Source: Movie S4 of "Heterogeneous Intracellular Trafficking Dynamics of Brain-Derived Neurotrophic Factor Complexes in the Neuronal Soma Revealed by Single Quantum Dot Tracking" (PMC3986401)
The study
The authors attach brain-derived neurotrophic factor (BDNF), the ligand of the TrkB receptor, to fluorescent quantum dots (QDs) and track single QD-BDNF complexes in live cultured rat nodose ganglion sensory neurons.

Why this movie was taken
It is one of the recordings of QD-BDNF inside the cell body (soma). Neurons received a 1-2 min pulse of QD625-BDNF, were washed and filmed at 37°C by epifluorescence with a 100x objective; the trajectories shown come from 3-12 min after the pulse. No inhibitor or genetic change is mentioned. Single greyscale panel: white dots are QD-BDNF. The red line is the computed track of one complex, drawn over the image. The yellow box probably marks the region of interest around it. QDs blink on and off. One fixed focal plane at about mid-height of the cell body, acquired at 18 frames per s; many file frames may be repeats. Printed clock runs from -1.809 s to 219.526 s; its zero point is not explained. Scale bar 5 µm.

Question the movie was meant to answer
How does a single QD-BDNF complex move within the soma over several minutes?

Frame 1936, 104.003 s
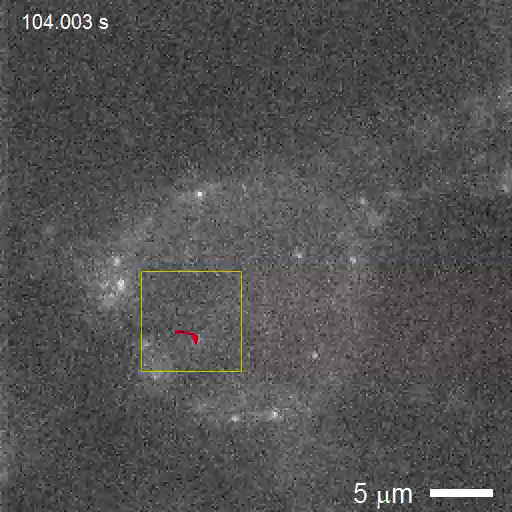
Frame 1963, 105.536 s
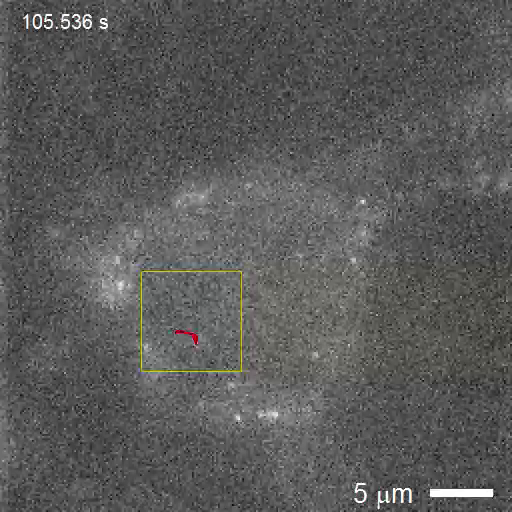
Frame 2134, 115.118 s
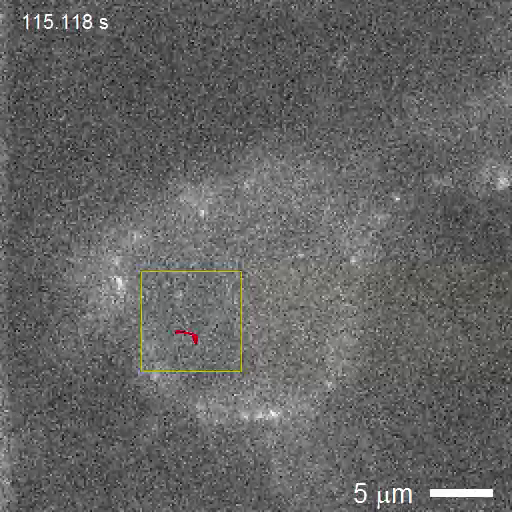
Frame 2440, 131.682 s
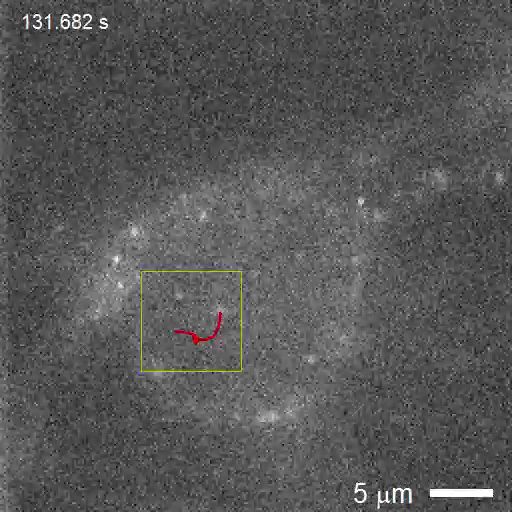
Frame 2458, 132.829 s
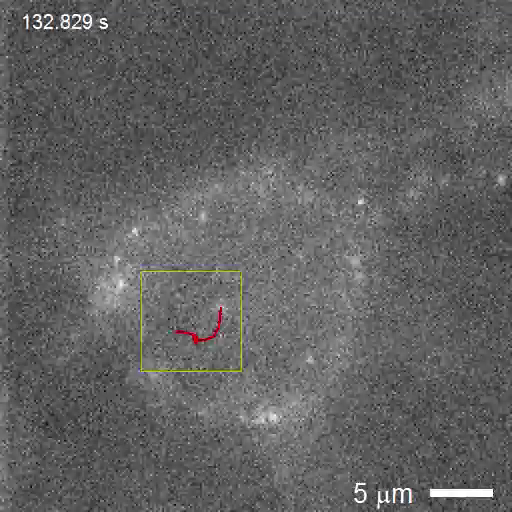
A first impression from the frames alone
One stretch of rim repeatedly holds ligand that feeds a common inner stopping place, which stays occupied to the end. Seen: one complex moves inward from this rim from about 104 to 118 s and stops. A second follows the same line at about 154-160 s and merges with it. The contact sheets add that a dot is seen rimward of the stopping place at 124.7 s and again at 194.2 s, roughly 2-2.5 µm from it and close to the same line. A dot is also still present at the stopping place at 213-219.5 s, about 100 s after the first arrival. Inference: this could be a repeated entry site with a docking or early sorting compartment beneath it, supplied along one actin or microtubule track. A stable membrane fold seen edge-on would look similar. That the late dot is the same complex is not proven.

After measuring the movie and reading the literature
A second dot retraces another's inward path
In one living sensory neuron, a spot of labelled BDNF moved about 1.5 micrometres in from the cell edge and stopped, and about 50 seconds later a second spot moved for 2 seconds along part of the same path, but whether it joined the first cannot be shown.

Of the reported repeated entry site, one complete inward run, one partial run and no demonstrated merger remain, at one site in one cell. The tests that would prove a docking compartment (membrane dye, surface quencher, endosome marker) cannot be made on this movie, and the one test of merging that can be made came out negative.

A bright dot sat in the rim for about 100 s, drifting with the cell. From about 103 s it travelled about 1.5 µm inward at 0.13-0.14 µm/s, leaving the diffuse rim signal behind. It settled near (202,215), and a dot is there to the end of the movie, moving only as other parked dots do. That it is the same complex throughout is inferred.

At 154.2 s a second dot appeared just inside the rim and moved the same way for 2 s and about 0.5 µm. Five of its six clear positions lie within 0.1 µm of the first path. It then faded about 0.9 µm short of the parked dot. Signal in the gap was somewhat high, but control windows reached the same level. After its arrival time the flux of the parked spot fell from 148±7 to 118±5 and later recovered, where a joined second dot should have raised it. Passing by, going dark or a change of focus fit better than fusion. The rimward dots at 124 and 194 s lie about 1 µm to the side and do not run inward.

An automated count of 284 tracks found two long inward runs, this one and one at a second site (58-62 s), and 16 short inward shifts; it missed the second run. Both long runs ended in parking, so the stop is not special to this site. With so many short shifts, I now expect about 0.17 chance overlaps of this kind, so coincidence stays a serious rival. S2, the only other long movie, shows a single run and parking but no repeated line.

The source paper reports short inward runs and immobility lasting minutes (Figs 5C, 6A). Its authors later found most BDNF dots in cell bodies stationary and could not detect fusion. Preferred endocytic sites exist in neurons, including the soma. What is left as new is a probable reuse of one short path, seen once. The cause is untested. A fixed lane feeding one endosome stands at about 8%.

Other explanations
1. Chance overlap. For: besides the two long runs, the automated count gave 16 short inward shifts of 6-11 px (some along the crowded rim or outside the cell). With about 16 short shifts, two long paths and ±2 px on a roughly 760 px perimeter, I expect about 0.17 coincidences, not the 3% first estimated from four runs. The site was also ligand-rich and chosen after looking. Against: close overlap and same direction. About 30%.
2. Membrane fold or tubule, with ligand sliding on its surface. For: no membrane dye. Against: the rim haze does not move in with the dot. About 15%, not excluded, and it overlaps with the track-sharing reading.
3. Second dot passes by, goes dark or leaves focus. For: no lasting flux gain, wider and dimmer spot from 156 to about 170 s. Now favoured over docking; a focus change could also produce the dimming.
4. Unrelated blinking dots. Rejected for run 1 (continuous). Not excluded for the end of run 2.
5. Drift. Rejected as the cause: other parked dots do not make the 20 px move.

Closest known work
Nearest: PMC3986401 (source, opened): same run and parking. Left as new: one partial second run over a used path, at one site.
PMC9008462 (passages opened): same group; 185 of 195 BDNF-QDs in DRG cell bodies stationary; 6 of 202 at late times moved as close pairs along one axon; fusion of two BDNF-QDs could not be detected. Same: parking, two dots on one path. Differs: axonal delivery, simultaneous rather than successive, no rim entry.
PMC12893284 (passages opened): clathrin and other endocytic pits lie in clearings of the membrane skeleton, in the soma of mature neurons too. A known basis for preferred entry sites; other neurons, and no inner stop in the passages read.
PMC2592694 (passages opened): virions use pre-existing clathrin pits, move to endosomes at about 0.4 µm/s, and a relatively static early endosome population is recalled. Other cell and cargo.

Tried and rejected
Merging by flux (no lasting gain, a temporary fall). Link of run 2 to the parked dot (weak, chosen after looking, windows overlap). Automated count of inward runs (finds 2 long runs and 16 short shifts, misses run 2), which raised my chance estimate from about 3% to about 17%. Rimward dots as extra supply (off the line, no inward motion). Drift and moving rim. Other double-use sites by sector kymograph (none clear) and in S2 (dots near the rim come and go, no clear repeated line; the S2 box is masked by its overlay). Blinking statistics were not usable: kept frames are 0.38 s apart. Not possible here: surface quench, markers, raw frames.

